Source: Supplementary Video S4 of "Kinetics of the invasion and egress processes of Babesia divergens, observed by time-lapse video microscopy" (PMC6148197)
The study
The authors film live Babesia divergens (Bd Rouen 1986 strain), a single-celled parasite that multiplies inside red blood cells, in asynchronous cultures of human A+ erythrocytes, to describe how parasites enter and leave the host cell.

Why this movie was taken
It belongs to the part on exit from the host cell, and follows an erythrocyte carrying a double paired pyriform (two pairs of pear-shaped sister parasites, each pair attached). Red is PKH26, a lipid dye labelling the erythrocyte plasma membrane; green is MitoTracker Green, labelling parasite mitochondria; grey is bright field. It is one merged panel, confocal, 63x oil objective, cells in suspension at 37 °C and 5% CO2. Other erythrocytes share the field; the paper does not mark which cell is followed. One frame every 0.753 s, 82 frames, printed clock 0 to 60.993 s. No scale bar.

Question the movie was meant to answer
How do the parasites and their host erythrocyte behave around the time of exit, in shape, position and timing, and where does each parasite end up?

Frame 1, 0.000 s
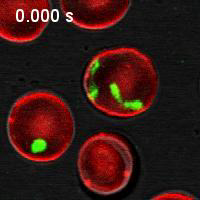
The system is a human erythrocyte and the *Babesia divergens* parasites growing inside it. The erythrocyte has no mitochondria of its own, so MitoTracker picks out the parasites, while PKH26 traces the host membrane, which is supported by a spectrin skeleton but cannot be repaired by new synthesis. From other work, *Babesia* soon loses the vacuole it enters in, lies directly in the host cytoplasm and divides by binary fission. One parasite gives a pair of attached pyriforms, the pair separates into two round trophozoites, and each of these can form a pair of its own, giving two pairs (PMC7565898). To spread, the parasites must breach the host membrane and invade new cells; exit depends on calcium and cGMP signalling, proteases and gliding motility (PMC12872469). The movie tests how host and parasites change around that step.

The likely subject is the erythrocyte holding four elongated parasites. One pair still meets at its narrow ends in an open V, and the other lies pressed along the membrane, where its overlap with PKH26 suggests close contact, though not crossing. This host still has a continuous membrane, slightly flattened and angular beside that pair, so exit has not begun. A neighbour carries a single compact parasite, probably an earlier, undivided stage, and the erythrocyte below appears uninfected, giving two useful comparisons.

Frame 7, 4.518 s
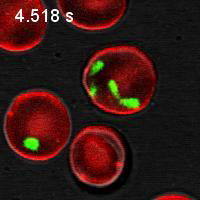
The host erythrocyte is still holding all four parasites, and the first sign of activity is in the pair along the membrane. The upper sister, at first a thin strip overlapping PKH26, now shows a fuller MitoTracker body whose broad end tilts into the host cytoplasm, while its narrow end still points toward its sister. Its contact with the membrane is therefore loose, not a fixed attachment or a crossing. It is probably flexing or pivoting about the shared narrow end, perhaps using its own actin-myosin motor. However, this pair dims and brightens between frames, so tilting through the thin confocal slice could explain part of the change.

The other pair keeps its V and its joined tips, so the sisters have not separated. The host membrane stays continuous and still slightly flattened beside the moving pair, with no swelling or collapse. The neighbouring erythrocytes only drift in suspension, including the uninfected one, so changes of position alone say nothing about exit.

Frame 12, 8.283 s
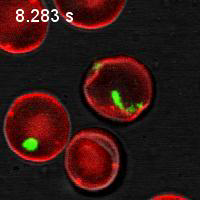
The host erythrocyte is now being deformed hard from within, so the quiet phase is over. The membrane beside the membrane-hugging pair buckles into a corner in under a second and folds deepest at about 6.8 s, when the infolding reaches the tip of the V-shaped pair's inner sister, then opens out by 8.3 s. The host's outline loses about a quarter of its area at the deepest fold and recovers to only about seven-eighths, while its neighbours keep their shapes. The spectrin skeleton is therefore still partly elastic, but the cell has not returned to its starting size. In other recordings *B. divergens* egress usually begins with such contact and deformation, and parasites treated with an actin inhibitor do not produce it (PMC12872469), so an actin-myosin push is probable here.

As the fold forms, both sisters of the membrane-hugging pair leave the confocal slice. A faint MitoTracker patch then appears farther along the membrane, on the outer side of a fresh PKH26 indentation. It could be a parasite starting to cross, or one beneath a fold above or below the slice; no gap in the membrane is visible. The V-shaped pair stays inside, but one sister now looks broken up beside a new membrane notch, probably as it tilts and presses there.

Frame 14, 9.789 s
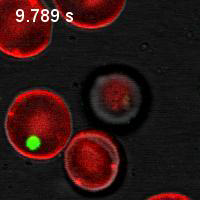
The host erythrocyte abruptly contracts and rounds up, probably the step at which its membrane becomes leaky. The first fold smooths out while the notch beside the V-shaped pair deepens into a sharp infolding, and by 9.0 s the outline is already about 14% narrower than at the start. One 0.75 s step later the host is a small, almost perfect circle, roughly two-thirds of its original width, inside a broad dark bright-field halo, while its neighbours keep their size and focus. In other *B. divergens* recordings the erythrocyte rounds up within seconds of the first deformation, probably because its membrane has been permeabilised (PMC12872469), and a sister movie of a tetrad shows the same sudden rounding. Lifting out of the focal plane probably adds to the change, because the PKH26 ring is replaced by a small diffuse disc, as if the slice now grazes the sphere. The strong remaining contrast suggests that most haemoglobin is still inside.

Just before rounding, one sister of the V-shaped pair leaves the slice and the other shortens and blurs. The faint MitoTracker patch lies flush with the smoothed membrane on the far side of the host, so a parasite is probably pressed into or through the membrane there. No parasite is yet visible outside the host.

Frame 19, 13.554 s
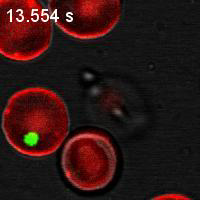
The host erythrocyte has probably just lysed, and the first parasite is already out. Between 9.789 and 10.542 s the host's strong bright-field contrast roughly halves, then fades over about 3 s, while its neighbours keep theirs. Haemoglobin gives an erythrocyte most of its optical density, so its escape through a leaky membrane would leave such a pale ghost. The ghost does not fall apart: its faint outline stays round and widens again slightly, to roughly four-fifths of the original width.

One body, probably a parasite, sits just outside the rim at 10.542 s, on the side where the faint MitoTracker patch lay in the membrane about two seconds earlier, so that patch probably marked its exit site. The other three appear within the outline: one is clear at once, one lies just inside the rim beside the first by 12.8 s, and a dim one lies at the opposite rim from about 12.0 s. They are probably still held inside the permeabilised cell, although a parasite lying above or below the ghost would look the same. None shows MitoTracker, probably because they lie outside the confocal slice, while faint PKH26 shows that host membrane remains.

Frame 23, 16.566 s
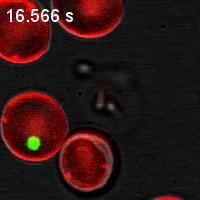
The lysed host persists as a pale, rounded shell, and the parasites are moving within and around it. The one already outside drifts farther off, roughly doubling its gap from the nearest other, so any tether between them has loosened or broken. The parasite that sat just inside the rim beside it moves inward, fastest between about 15 and 16.6 s, until it lies next to the third. Those two now appear elongated and side by side, perhaps joined sisters, with faint PKH26 between them. Its inward path across the ghost suggests that it had not escaped at all, and that only one parasite has so far.

The dim body at the opposite rim travels round the ghost's edge through roughly a quarter of the circumference in about 3 s, keeping to the wall. This fits a parasite moving along the membrane, by its own motor or carried by flow, better than a passive fold. The ghost's outline fades further but does not clearly shrink, so the loss is mainly of contrast. Neighbours keep their contrast, and their PKH26 rings stay intact with no invasion, which supports host lysis over a general focus change.

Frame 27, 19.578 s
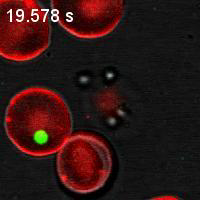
All four parasites can now be accounted for around the ghost of their host. The body that ran along the rim sharpens from about 17.3 s into a compact refractile parasite on the ghost's edge, near the one that left first. The other two lie within the ghost's outline on the side nearest the uninfected erythrocyte. Two on each side would fit two sister pairs, but the first-released parasite and the rim parasite reached these positions from opposite sides of the host, so the pairing is not reliable.

The two within the outline stay close but keep reorienting, closing up at 18.8 s and parting again by 19.6 s, which suggests motility in a confined space or tumbling. The PKH26 patch has strengthened to less than half an intact erythrocyte's width, yet the bright-field shell around it is nearly twice as wide and has lost little size since lysis. The patch is therefore probably a grazing slice through the cap of a ghost that keeps its form. Small PKH26 specks nearby may be shed fragments. The parasites still lack MitoTracker, probably because they lie outside the confocal slice, and none has entered a neighbour.

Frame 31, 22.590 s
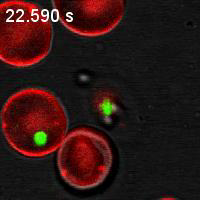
Three parasites gather within the outline of the ghost, leaving the first-released one alone outside. By 20.3 s the rim parasite lights up with MitoTracker, confirming that this body is a parasite and supporting the focal-slice explanation for the missing signal. In one 0.75 s step it then moves inward by about a quarter of an erythrocyte's width, onto the PKH26 patch at the ghost's centre, and stays against another parasite. The first-released parasite barely moves meanwhile, so bulk flow is a poor explanation; the parasite's own motility is more likely. Three parasites moving under or across one ghost membrane suggests that lysis has opened the cell without freeing them all, although a parasite crossing above or below the ghost cannot be ruled out.

The parasite nearest the uninfected erythrocyte runs to that side of the ghost at 21.1–21.8 s, close to the neighbour's rim, then returns to the others by 22.6 s. It stays within or at the edge of the ghost's outline, so the ghost wall may still separate it from that cell and turn it back. The erythrocyte shows no dent or entry.

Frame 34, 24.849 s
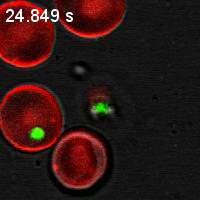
Three parasites are still working as a tight cluster inside the outline of the ghost rather than dispersing. The MitoTracker-bright parasite shifts toward the ghost's centre at 23.3 s, leaving two refractile parasites splayed on its other side, then settles back between them by 24.1 s. By 24.8 s the three lie nearly in a row, with MitoTracker spread across the middle, perhaps from more than one parasite. This quick back-and-forth suggests parasites pivoting against each other or against the membrane that confines them. Their own motility could drive it, though tumbling of the whole cluster could look similar.

The PKH26 patch becomes fainter and lies to one side of the row, but the faint bright-field shell still surrounds patch and parasites together, at roughly three-quarters of the host's original width. The dimming therefore reports the ghost's cap moving through the slice, not loss of its enclosure. The first-released parasite drifts slightly farther away, but nearby erythrocytes drift too, so this need not be gliding. No neighbouring erythrocyte is deformed.

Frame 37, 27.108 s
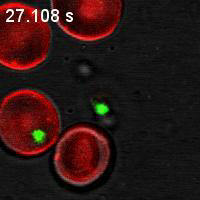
The parasites first draw into a tighter cluster, then one swings out toward the uninfected erythrocyte. Between 24.8 and 26.4 s the row closes up until a single refractile parasite is visible against the MitoTracker-bright one. By 27.1 s a dim body, probably that parasite, lies between the MitoTracker signal and the erythrocyte's rim. This fits another pivot within a confined group, driven by gliding motility or by tumbling. The erythrocyte has itself drifted closer and shows no dent, so nothing here indicates invasion.

The ghost's PKH26 fades almost completely while neighbouring membranes stay bright, which argues against general bleaching. The faint bright-field shell is still there around the cluster, so the membrane has left the focal slice rather than come apart. It may be what keeps the three parasites together, with attachment between them as an alternative. The third parasite is no longer resolved, perhaps hidden behind the bright one. The first-released parasite remains apart, blurring as it probably leaves focus.

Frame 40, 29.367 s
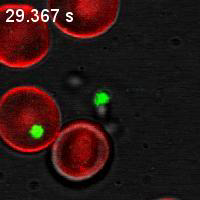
The cluster is loosening: one parasite has pulled away from the other two and reached the rim of the uninfected erythrocyte. The third parasite, hidden at 27.1 s, reappears by 27.9 s between the MitoTracker-bright parasite and the outer one, so it had only been masked. The outer parasite's distance from the bright one more than doubles, mostly by 28.6 s, while the middle and bright parasites stay together. Any hold on the outer parasite has therefore stretched or broken. It now lies at the edge of the ghost's faint outline, where the ghost meets the erythrocyte, so it may be leaving the ghost or pressing on its wall. The bright parasite briefly looks tapered at 28.6 s, as expected if a pyriform is turning through the slice.

The erythrocyte shows no dent beside the outer parasite, which blurs there, so this is contact at most. The first-released parasite drifts away from the upper erythrocytes, which barely move, suggesting motility or local flow. PKH26 has vanished beside the cluster, but an arc of the bright-field shell persists, so unseen ghost membrane can still hold the two inner parasites.

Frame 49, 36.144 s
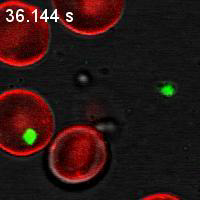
One parasite breaks out of the ghost and leaves. The MitoTracker-bright parasite is still with its neighbour within the ghost's outline at 30.1 s, reaches the edge by 30.9 s and is clear of it by 31.6 s. It travels about one erythrocyte diameter in under 4 s, in uneven steps of roughly 1 to 3 µm/s if the cell is about 7.5 µm wide, and almost stops after 33.9 s. The erythrocytes and the first-released parasite barely drift meanwhile, so general flow is a poor explanation. Fast runs and pauses resemble those of free *B. divergens* merozoites in a companion movie, and actin-myosin gliding is probable, though a local current could contribute.

At least one parasite stays between the ghost and the uninfected erythrocyte, elongated by 36.1 s with its narrow end touching the erythrocyte's membrane. It may be one pyriform or two overlapping, since the middle parasite is no longer seen separately. The rim looks slightly angular there from 33.1 s, but there is no clear infolding or entry. A faint PKH26 patch returns by 34.6–36.1 s inside the persistent bright-field shell, as the ghost's cap drifts back toward the slice.

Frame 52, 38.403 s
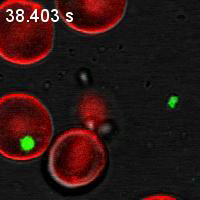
The ruptured host persists as a rounded ghost, and two of its parasites are still working within or against it. The PKH26 patch strengthens steadily to an oval about half an intact erythrocyte's width, as the ghost drifts back toward focus. It is a filled, soft-edged disc inside a fainter bright-field shell about three-quarters of the original host's width, so it is probably a slice through the ghost's cap, not the whole membrane. The elongated body at the uninfected erythrocyte's rim resolves into two parasites at 36.9 s, lines up end to end at 37.7 s, and separates again by 38.4 s. It was therefore two overlapping parasites, not one pyriform. Both lie within or at the edge of the ghost's outline, so they may still be enclosed; the PKH26 narrows at the inner one, which may adhere to the membrane or simply mask it.

The uninfected erythrocyte stays slightly angular beside the pair, with no infolding or entry. The first-released parasite, now elongated, lies just beyond the ghost's other end. The departed parasite moves only modestly, and its MitoTracker signal becomes smaller and lobed, probably as it turns through the slice.

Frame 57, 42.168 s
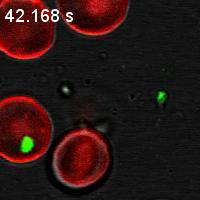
The parasites are separating further. The first-released one leaves the ghost's far end and moves about a third of an erythrocyte's width toward the infected neighbour, mostly between 39.2 and 40.7 s, while the erythrocytes barely shift. A brief MitoTracker flash at 41.4 s confirms that this body is a parasite, passing through the slice. Gliding is plausible, though a small step back at 41.4 s also allows tumbling or local flow. It looks more compact, probably turning end-on.

The departed parasite drifts back toward the ghost until 39.9 s, then partly reverses as its MitoTracker outline broadens and shrinks. This suggests turning in place rather than continued directed travel.

The other two splay into a V against the uninfected erythrocyte, still within the ghost's faint outline, then part at their outer ends. The erythrocyte's flattened rim rounds up by 39.9 s, so the deformation was elastic and reversible. At 42.2 s a slight peak meets the inner parasite, perhaps adhesion, but there is no entry. The PKH26 disc and this pair fade together, probably leaving focus, while an arc of the bright-field shell remains. The neighbour's resident parasite becomes oval, perhaps flexing.

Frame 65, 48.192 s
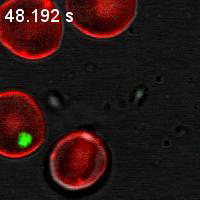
The free parasites are still moving, but each behaves differently and none has clearly invaded. The departed parasite alternates quick runs with pauses: it works back toward the rupture site, with its fastest steps at about 42.9 and 47.4 s (roughly 2 to 2.5 µm/s for a 7.5 µm erythrocyte), then reverses by 48.2 s. Its MitoTracker dims and returns, then gives way to a refractile, elongated body, so it is probably passing in and out of the slice while turning. Runs, pauses and reversals fit a motile parasite better than steady flow, but tumbling remains possible.

The first-released parasite roughly halves its gap to the infected neighbour, partly by its own shift. That erythrocyte flattens into a corner on the facing side, most clearly at 47.4 s, but the visible gap means contact would have to lie outside the slice. Its resident parasite or cell tilt could also bend the rim.

The last two parasites fade at the uninfected erythrocyte. Its rim there becomes flatter and brighter, perhaps pressed or overlain by a parasite, but there is no MitoTracker inside. The ghost's PKH26 has left the slice, yet a faint bright-field arc over this spot shows that the ghost is still present.

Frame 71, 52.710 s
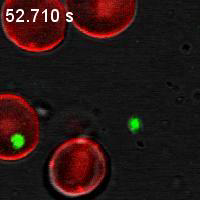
The first-released parasite has reached a possible new host: it closes its gap to the already infected erythrocyte, mostly after 51.2 s, and touches its rim by 52.7 s. It moves farther than that cell drifts and stays elongated, pointing obliquely at the membrane. This could be the first step of attachment, driven by gliding or by chance drift. The rim looks slightly angular there but has no infolding, and the only MitoTracker inside is the resident parasite's, so there is no sign of entry.

The departed parasite swings from upright to nearly crosswise by 49.7 s and has travelled about half an erythrocyte's diameter by 51.2 s, then reverses. It goes farther than any erythrocyte drifts, but this turning fits tumbling as well as motility. Its MitoTracker returns, so the earlier loss was focal, not loss of staining.

Faint PKH26 reappears beside the uninfected erythrocyte from about 52 s, under a bright-field arc of the same breadth as before, so the ghost persists against that cell. The erythrocyte has rounded up again with no MitoTracker inside; its two neighbouring parasites remain unresolved.

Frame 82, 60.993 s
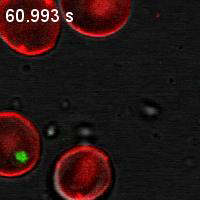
The first-released parasite's contact with the infected erythrocyte proves brief. It travels with that cell as both drift, is close against its rim again at 57.2–58.7 s, then stands clear by 59.5 s and stays free. This fits weak adhesion that fails before entry, though shared local flow could also carry it in and out. That erythrocyte's MitoTracker still comes only from its resident parasite, whose signal weakens, probably through focus drift or bleaching.

Two refractile bodies re-emerge beside the uninfected erythrocyte from about 56 s, one against its rim and one just outside, blur at 58.7–59.5 s and return. They are probably the unresolved pair, so neither appears to have entered. They surface where the ghost's faint arc lay, so whether they ever left the ghost is not settled. The departed parasite has lost most MitoTracker by 56.5 s, flickers at 58.7 s, turns crosswise and drifts outward.

An upper erythrocyte becomes angular with no parasite visible nearby, so angular rims alone are weak evidence of contact. The movie therefore ends about 50 s after probable lysis with two parasites clearly free, two beside the uninfected erythrocyte and perhaps still tied to the ghost, and no invasion seen.

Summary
*Babesia divergens* multiplies inside a human erythrocyte, then must breach it and reach new cells. At 0 s the host holds four MitoTracker-labelled parasites inside a continuous PKH26 membrane. From about 5 s the parasites pivot and the membrane beside them buckles, folds and only partly recoils, probably under parasite-generated force. At 9.0–9.8 s the host contracts and rounds up. Its bright-field contrast then drops sharply by 10.5 s and fades over about 3 s, as expected if haemoglobin escapes through a leaky membrane.

One parasite is outside at 10.5 s, on the side where a MitoTracker patch had lain in the membrane. The other three stay within the outline of a pale, rounded ghost that keeps roughly three-quarters of the host's width. A second parasite leaves at 30.9–31.6 s and runs about one erythrocyte diameter. The last two work between the ghost and an uninfected erythrocyte. The first-released parasite briefly touches an infected erythrocyte at about 53–59 s.

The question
The movie answers it partly. The order is deformation (5.3–8.3 s), contraction and rounding (9.0–9.8 s), loss of host contrast (9.8–13.6 s), and one-by-one release over at least 20 s. At 61.0 s the first-released parasite stands near the infected erythrocyte, the second is well away, and two lie beside the uninfected one, outside it; no invasion is seen.

The rupture itself is not resolved: focus changed as the host lysed and no membrane gap was visible. Bright field cannot separate a parasite inside the ghost from one above or below it, so whether the last two left the ghost, when each pair separated, and each parasite's lineage remain uncertain.

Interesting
1. The host folds first, then rounds up and loses contrast. In other work *B. divergens* treated with cytochalasin D still permeabilises the erythrocyte but neither dents it locally nor escapes (PMC12872469), so the folding here probably reports the motor and the rounding reports a secreted lytic activity. I am confident of the sequence, less sure of the cause in this cell. A permeability probe imaged together with PKH26 in fast volumes would show which comes first.

2. The ghost does not collapse, and three parasites stay within its outline for about 15–20 s after lysis. A persistent membrane shell may confine them, as in a sister movie where parasites keep moving inside an intact-looking ghost. It may also explain why two stay beside an uninfected erythrocyte for about 30 s without entering, when contact to entry normally takes about 11 s (PMC12872469). Confidence is moderate, because the PKH26 shows only a grazing cap. Three-dimensional imaging of PKH26 with a spectrin label would settle it.

3. The second parasite to leave averages roughly 2 µm/s over about 4 s, with steps up to about 3 µm/s for a 7.5 µm erythrocyte, and later alternates runs and pauses. That is faster than the 1.2 µm/s reported for *Babesia bovis* gliding (PMC3323635) but close to the 2.4 µm/s average given for a free merozoite in this study's first video. Confidence in motility is moderate, because it also reverses and turns. Tracer beads and actin inhibitors would distinguish it from flow.

